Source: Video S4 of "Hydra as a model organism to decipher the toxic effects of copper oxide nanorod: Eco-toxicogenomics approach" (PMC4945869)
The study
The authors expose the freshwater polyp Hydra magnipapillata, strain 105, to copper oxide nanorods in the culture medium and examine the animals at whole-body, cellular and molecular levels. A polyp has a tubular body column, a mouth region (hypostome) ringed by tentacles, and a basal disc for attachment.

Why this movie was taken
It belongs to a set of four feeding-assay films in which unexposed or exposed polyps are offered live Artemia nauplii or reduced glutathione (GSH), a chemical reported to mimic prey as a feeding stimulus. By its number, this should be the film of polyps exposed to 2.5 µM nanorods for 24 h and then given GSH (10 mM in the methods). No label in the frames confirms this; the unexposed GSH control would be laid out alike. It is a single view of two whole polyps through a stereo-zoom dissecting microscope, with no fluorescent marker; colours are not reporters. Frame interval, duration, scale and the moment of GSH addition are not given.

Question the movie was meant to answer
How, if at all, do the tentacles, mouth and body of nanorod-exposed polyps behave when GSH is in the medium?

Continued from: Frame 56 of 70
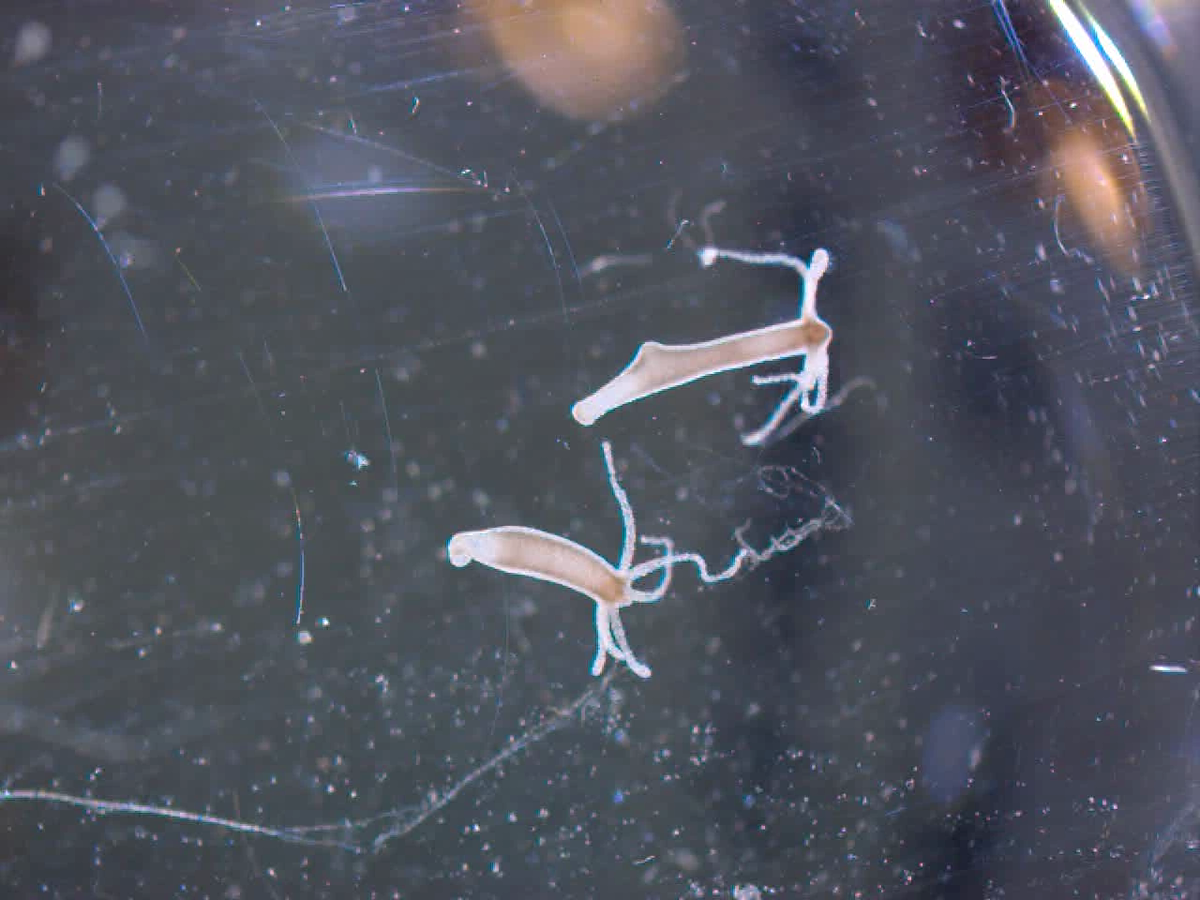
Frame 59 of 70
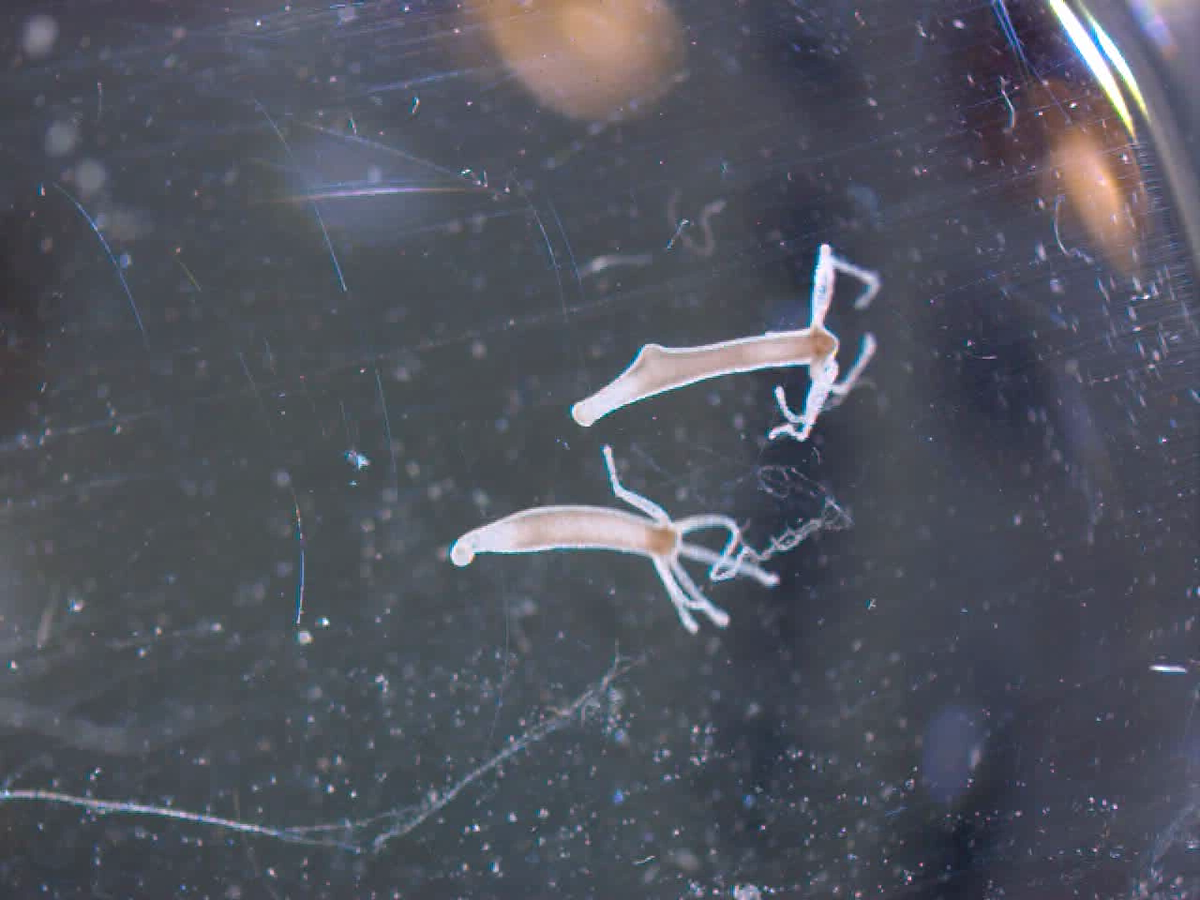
The less extended polyp keeps recovering: its column lengthens by about a quarter and loses its curve while the aboral end stays put, mostly in the last two frame steps. Lengthwise fibres are probably relaxing, more on the concave side, as circular fibres keep up pressure in the gut. The advancing crown loosens both tip-held tentacles. The one near the neighbour's foot kinks with its tip in place, and the debris-held one bows into a broad loop, so neither seems to be pulling the crown. In the last step the curled free tentacle apparently opens and reaches outward past the debris, the opposite of a feeding curl.

The anchored polyp barely changes its column, and its possible bud persists. Two tentacles first shoot forward past the mouth, then withdraw; one hooks, others coil together and loosen again. A bent tentacle ends up beside the upright one, on the oral side. The hypostome is left uncovered again, so this brief, asynchronous activity still resembles searching more than sustained GSH feeding.

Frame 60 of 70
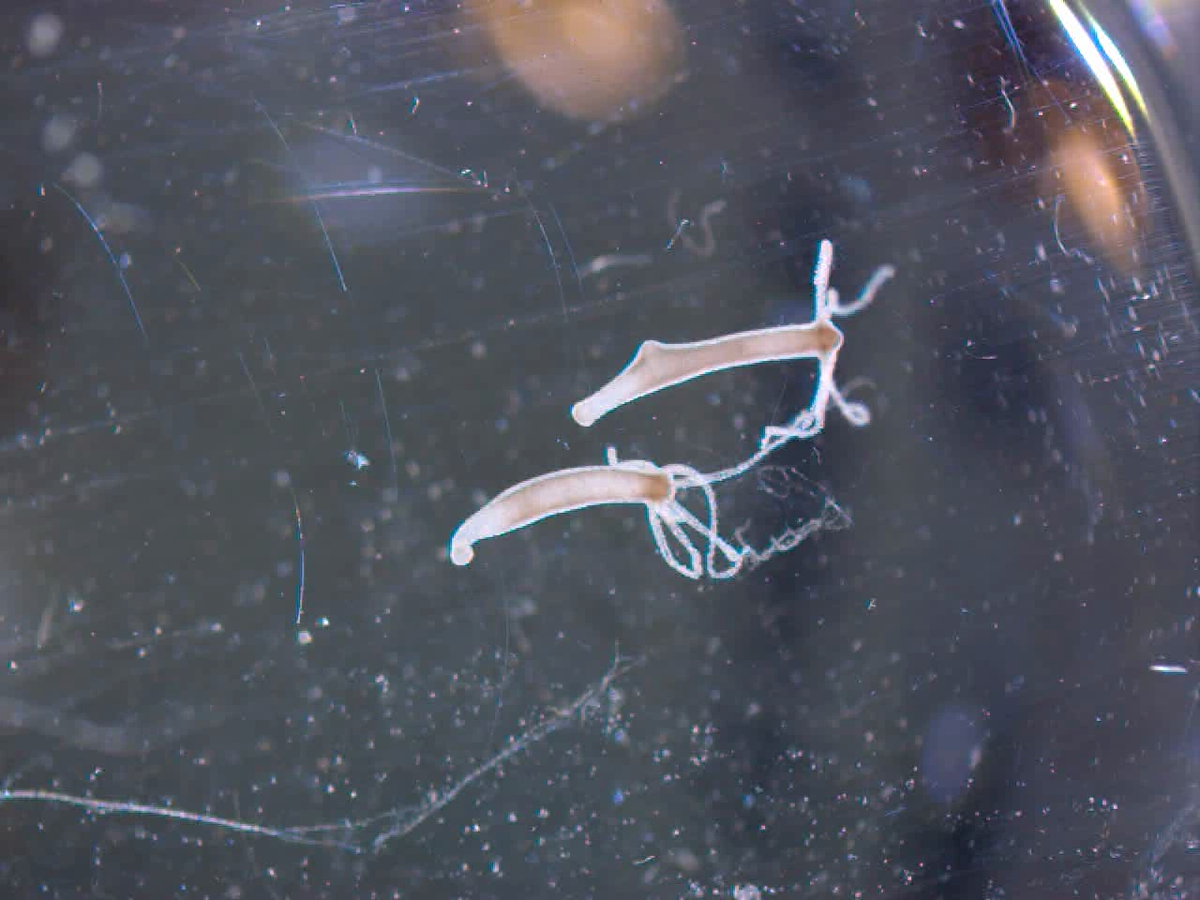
The less extended polyp swings its column toward its neighbour, pivoting near the foot, which stays in place. Its length changes little, so unequal lengthwise tension near the base, rather than further whole-column extension, probably moves the crown. The tentacle near the neighbour's foot folds slack along the trunk while its tip stays almost where it was, and the debris-held one is drawn into a longer loop, both supporting tip adhesion. Two free tentacles bend into a closed loop, tips together but away from the mouth.

A slender tentacle now spans the gap between the animals. It is probably the swinging polyp's own: it rises from that crown, whose five other tentacles can be followed separately, and this animal began with six. Its far end lies among the anchored polyp's zigzagging tentacles, so the swing probably carried it into contact or near contact, although contact could also have come first. The anchored column hardly changes, while one tentacle coils at its tip and another opens outward. Neither crown folds over the mouth, and contact between tentacles now offers another stimulus besides GSH.

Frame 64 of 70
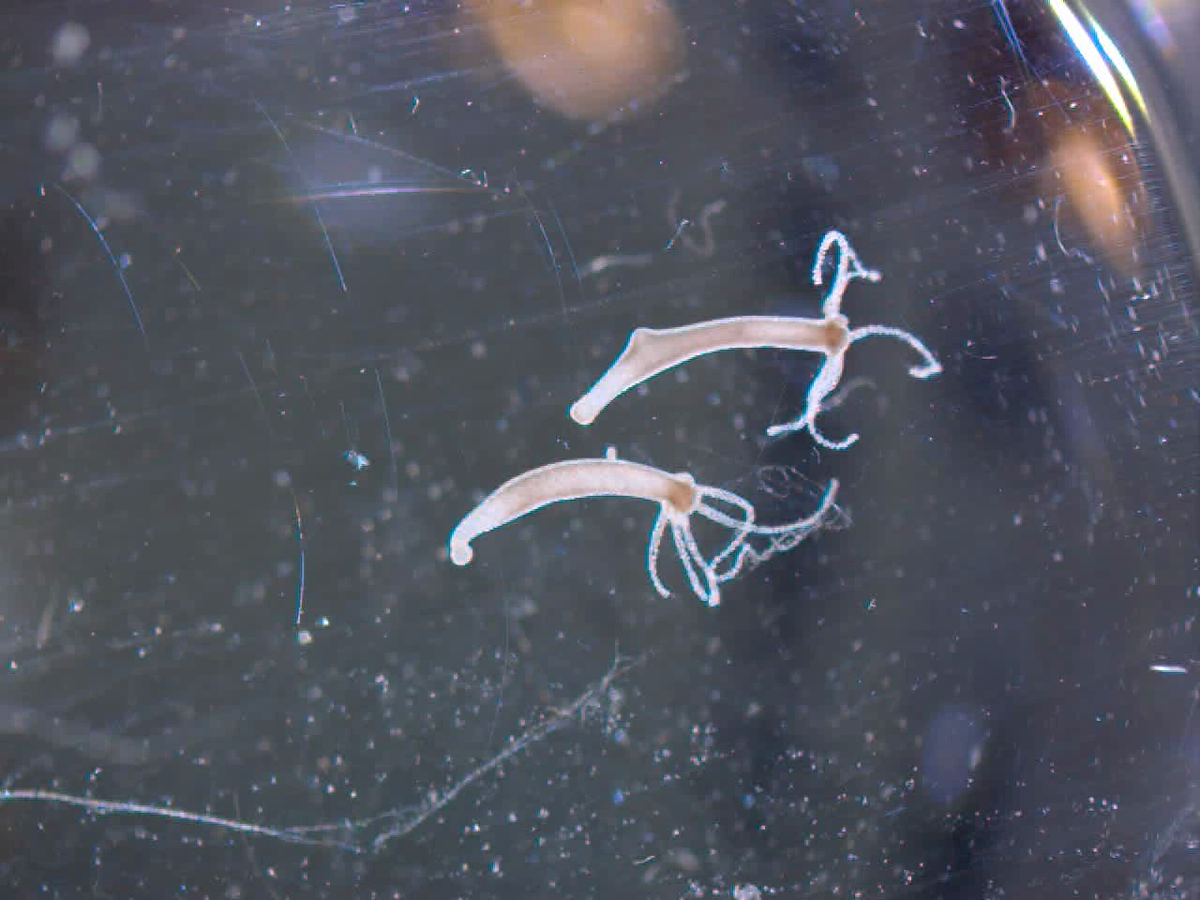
The less extended polyp probably releases its contact with its neighbour: within one frame step its bridging tentacle leaves the other animal's tentacles and arches instead from its own crown toward the debris, at a similar length. Separation triggers no whole-body contraction. Instead, this column lengthens slightly, and its two looped tentacles part at once; one later shortens and re-extends. The tentacle along the trunk keeps its tip in place, further supporting adhesion.

The anchored polyp's column mainly bows slightly while its tentacles work separately. The upright one bends into a lasting hook, tip turned away from the mouth; its neighbour reaches outward, then kinks and shortens. A lower one extends, then apparently swings forward past the mouth in the last step. Local, staggered muscle contraction fits this better than a shared feeding command. Both crowns remain open, so searching is still likeliest, without showing why a sustained GSH response is absent.

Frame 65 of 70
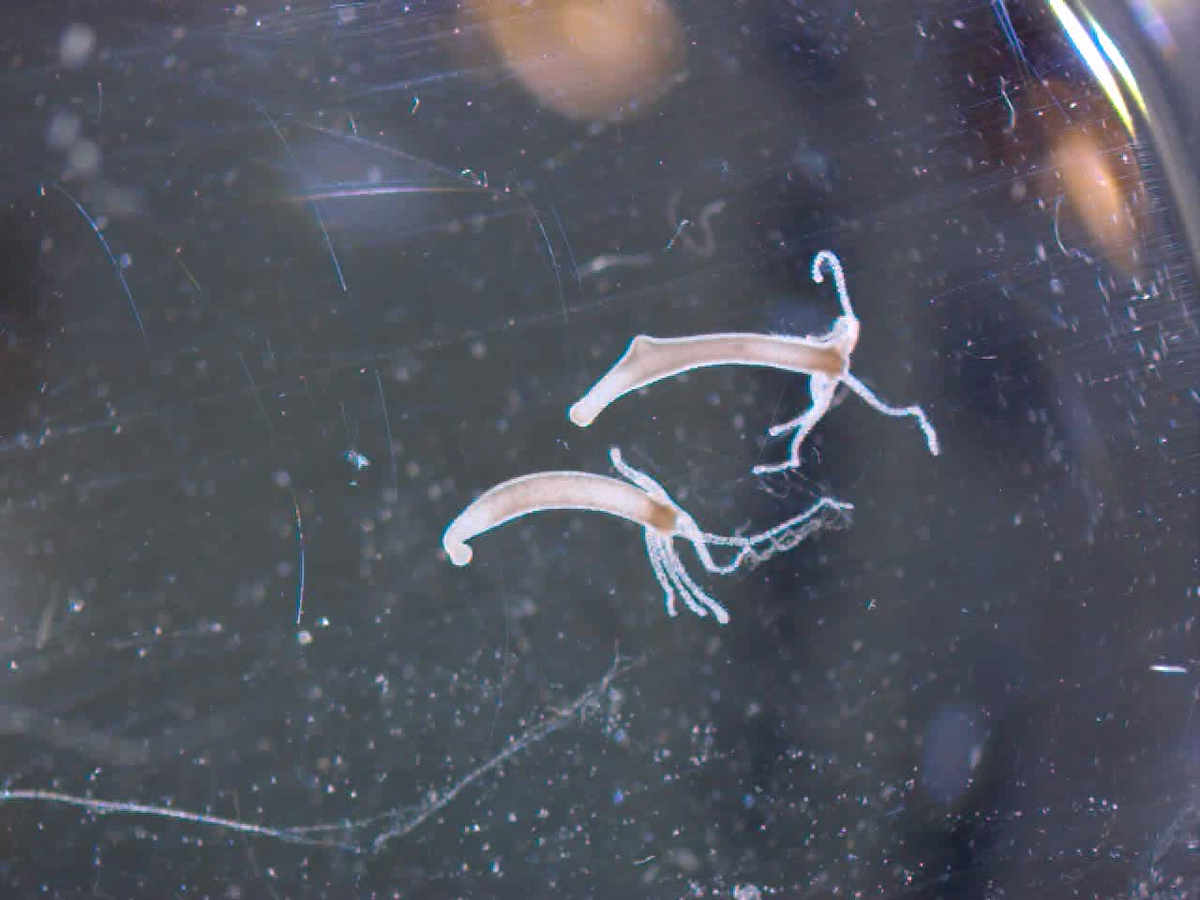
The less extended polyp draws its crown back toward its fixed foot and away from its neighbour. Its column shortens only slightly and keeps its arch, so this is probably a mild lengthwise contraction combined with bending. The retreat exposes the tentacle lying along the trunk, whose tip hardly moves even as its base shifts, strengthening the case for tip adhesion. The wide debris-side loop tightens as slack is taken up, and another tentacle straightens onto the debris. The remaining tentacles trail in parallel beneath the crown.

The anchored polyp swings its crown toward its neighbour with little change in column length, probably through unequal lengthwise tension. One upright tentacle keeps its hook, while the kinked one beside it is no longer distinct; it has probably contracted to a thick stub or folded back along the trunk. The forward tentacle swings down into a zigzag, and a lower hook reverses toward the foot. Neither crown closes over the mouth, so local, staggered control still fits searching better than sustained GSH feeding.

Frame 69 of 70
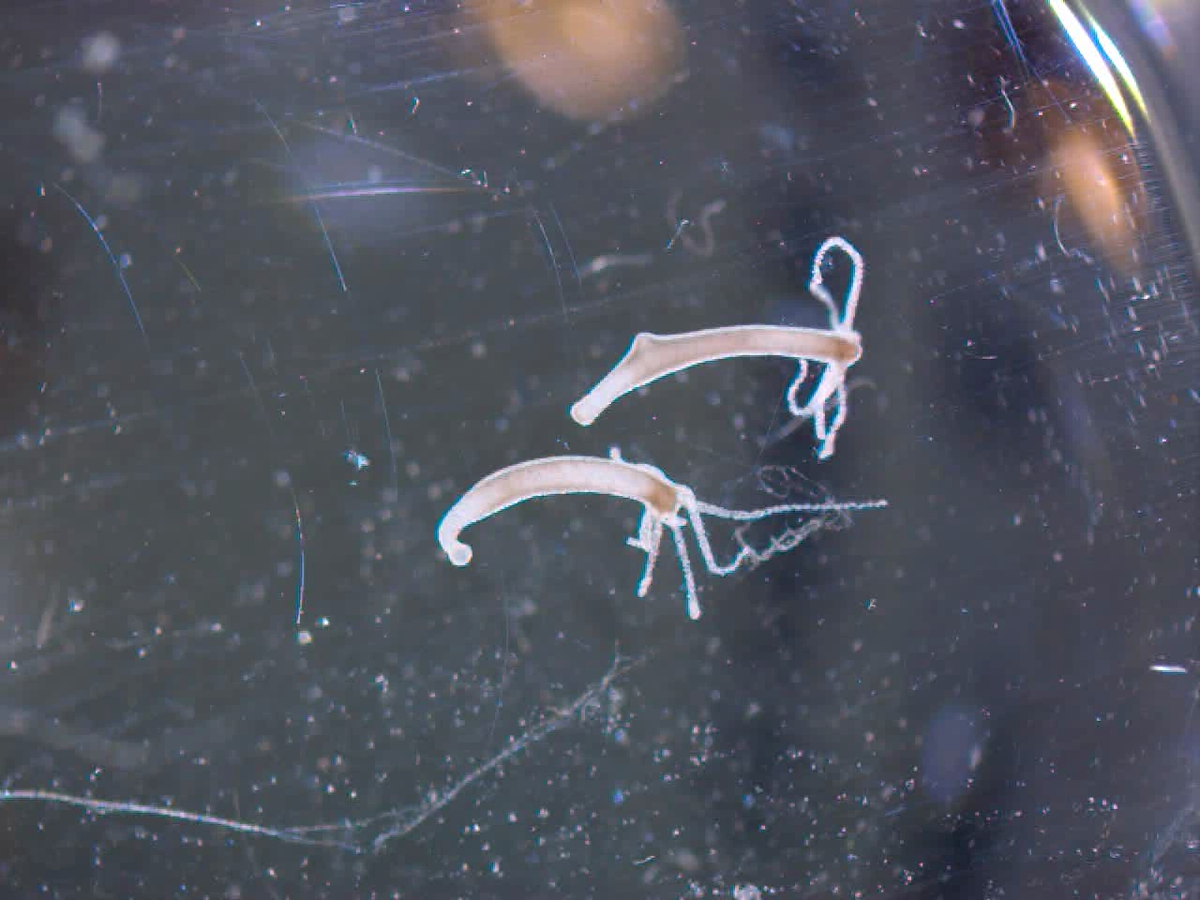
The anchored polyp reaches into its neighbour's space and then withdraws. Its forward tentacle swings toward the debris, meeting or nearly meeting the neighbour's tentacle there for two frames, then shortens and bends beneath the crown within one step. Contact may have triggered this local contraction, but spontaneous activity is possible. The tentacle I lost beside the hooked one reappears, reaches aborally and folds back, so its retraction was temporary. The hooked one's tip then curls toward the crown, apparently closing a loop with its neighbour, while the column barely straightens.

As that contact ends, the other polyp stretches a free tentacle out straight past the debris. A separate tentacle stays bent into a V with its tip at the near end of the debris, so that attachment evidently holds. Another free tentacle shortens to a small hook. The column lengthens slightly, then arches over the trunk-side tentacle, whose tip stays put.

Some curls resemble feeding, but neither crown gathers over its mouth. Movement clearly persists; without a control in view or GSH timing, impaired chemoreception cannot be inferred.

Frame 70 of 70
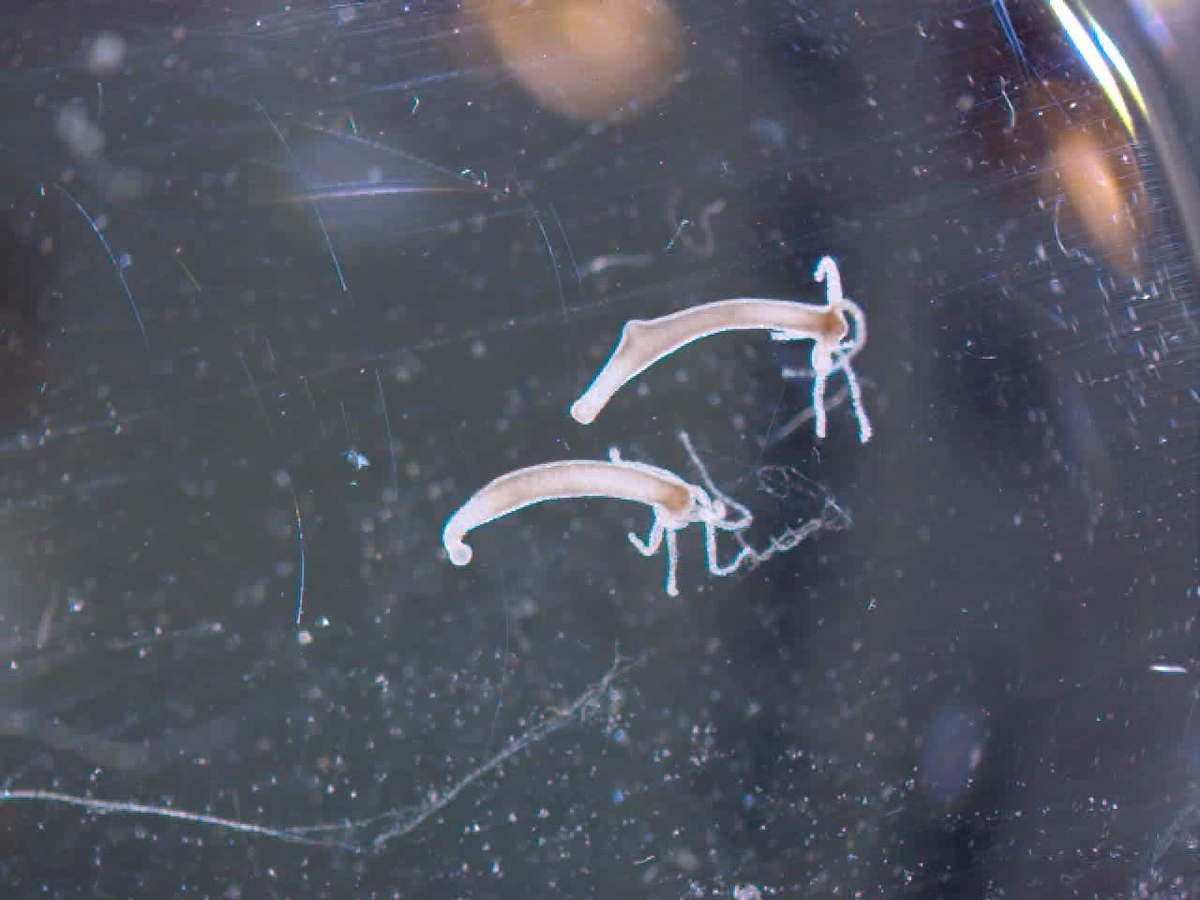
The anchored polyp arches its column more strongly over its fixed foot, probably through greater lengthwise tension on the concave side, and its upright tentacle loop comes apart. One upright tentacle is now a short, thick hook, as local contraction would produce. Another arcs closely in front of the hypostome, but it appears to pass around the mouth rather than settle on it, and two lower tentacles straighten away from the crown.

The other polyp doubles back the tentacle it had stretched past the debris, leaving its tip pointing toward its neighbour. A separate tentacle keeps its hold on the debris. A free tentacle bends sharply, while the column barely changes.

The film ends with nerve and muscle visibly working and curls near both mouths, but no sustained whole-crown folding. In the paper's other GSH film, presumably of unexposed polyps, one of two animals does gather most of its tentacles around the mouth and keeps them there. The pattern here fits searching or a weak GSH response; with two animals per film and doses that cannot be compared, it hints at, but cannot establish, copper-impaired chemoreception.

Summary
Hydra moves by shortening lengthwise ectodermal muscle against circular endodermal muscle and gut fluid, under nerve-net control. No frame interval is given, so times are frame numbers. By frame 5 the anchored polyp had extended from a short oval. A pipette, probably delivering GSH, appeared at frame 6. The anchored column shortened (7), re-extended (12) and contracted again by about a third (41), its foot fixed throughout. Its tentacles became more active from about frame 27, shortening, hooking and re-extending mostly out of step.

The other polyp stayed compact, arching and relaxing (8–12), probably shifting gut fluid aborally (16), snapping between bends (21–32) and contracting almost into a ball (47). It recovered gradually, becoming a long column by frame 59, while two tentacle tips stayed held. From frame 59 both columns were long, and many tentacles were shorter and more bent than the straight, radiating ones of frame 1. Curls came near both mouths (52, 70), but neither crown closed.

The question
Partly. These polyps, presumably nanorod-exposed, still bend, contract and recover (5–12, 41, 47–59), so gross neuromuscular paralysis is unlikely. Tentacles writhe individually (27–37, 56–70) and end shorter and more bent than at the start, which could be a slow or incomplete GSH response. Brief, partial curls approach the mouth (47, 52, 70), but no sustained whole-crown folding appears in 64 frames after the pipette, and mouth opening is not resolved. In the companion GSH film S2, presumably of unexposed polyps, a pipette also enters at frames 6–7; by about frame 24–32 one animal has most tentacles bent around its mouth and keeps them there to the end (53), while the other only writhes. Elsewhere, 10 µM GSH fully curled the tentacles of all untreated H. magnipapillata in about two minutes (PMC4212090). The response here therefore looks weaker than the fuller control response. Two animals per film, unlabelled treatments, unknown frame intervals and GSH timing inferred from the pipette mean that copper is a plausible but unproven cause; searching, neighbour contact or uneven GSH delivery could give the same pattern.

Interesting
Late in the film (59–70) both columns are extended while many tentacles are short and bent. The fuller responder in S2 ends in a similar posture, but with its tentacles gathered around the mouth. These polyps may therefore sense GSH and start the response without coordinating the final inward curl. Confidence is low. Timed GSH dosing, with tentacle lengths, curl scores and mouth close-ups in exposed and control polyps, would test it.

One tentacle tip stays near the neighbour's foot (16, 37, 59) while its own crown moves and the tentacle stretches or kinks, and another stays on the debris to the end (56, 69, 70). Adhesive nematocysts may anchor them, perhaps aiding posture or locomotion. I am fairly confident they are held, less so about how. High-magnification imaging of the tips for discharged isorhizas, or gentle detachment, would help.

The anchored polyp keeps a bulge at the trunk–stalk junction through shortening and extension (12–70). It could be an early bud, suggesting that budding had begun before or despite exposure. A polyp in the companion film S3, presumably also exposed, carries a clearer knob at the same level. Confidence is moderate; a local fold or swelling is possible. Following it for two days, or staining for bud markers such as Wnt3, would decide.

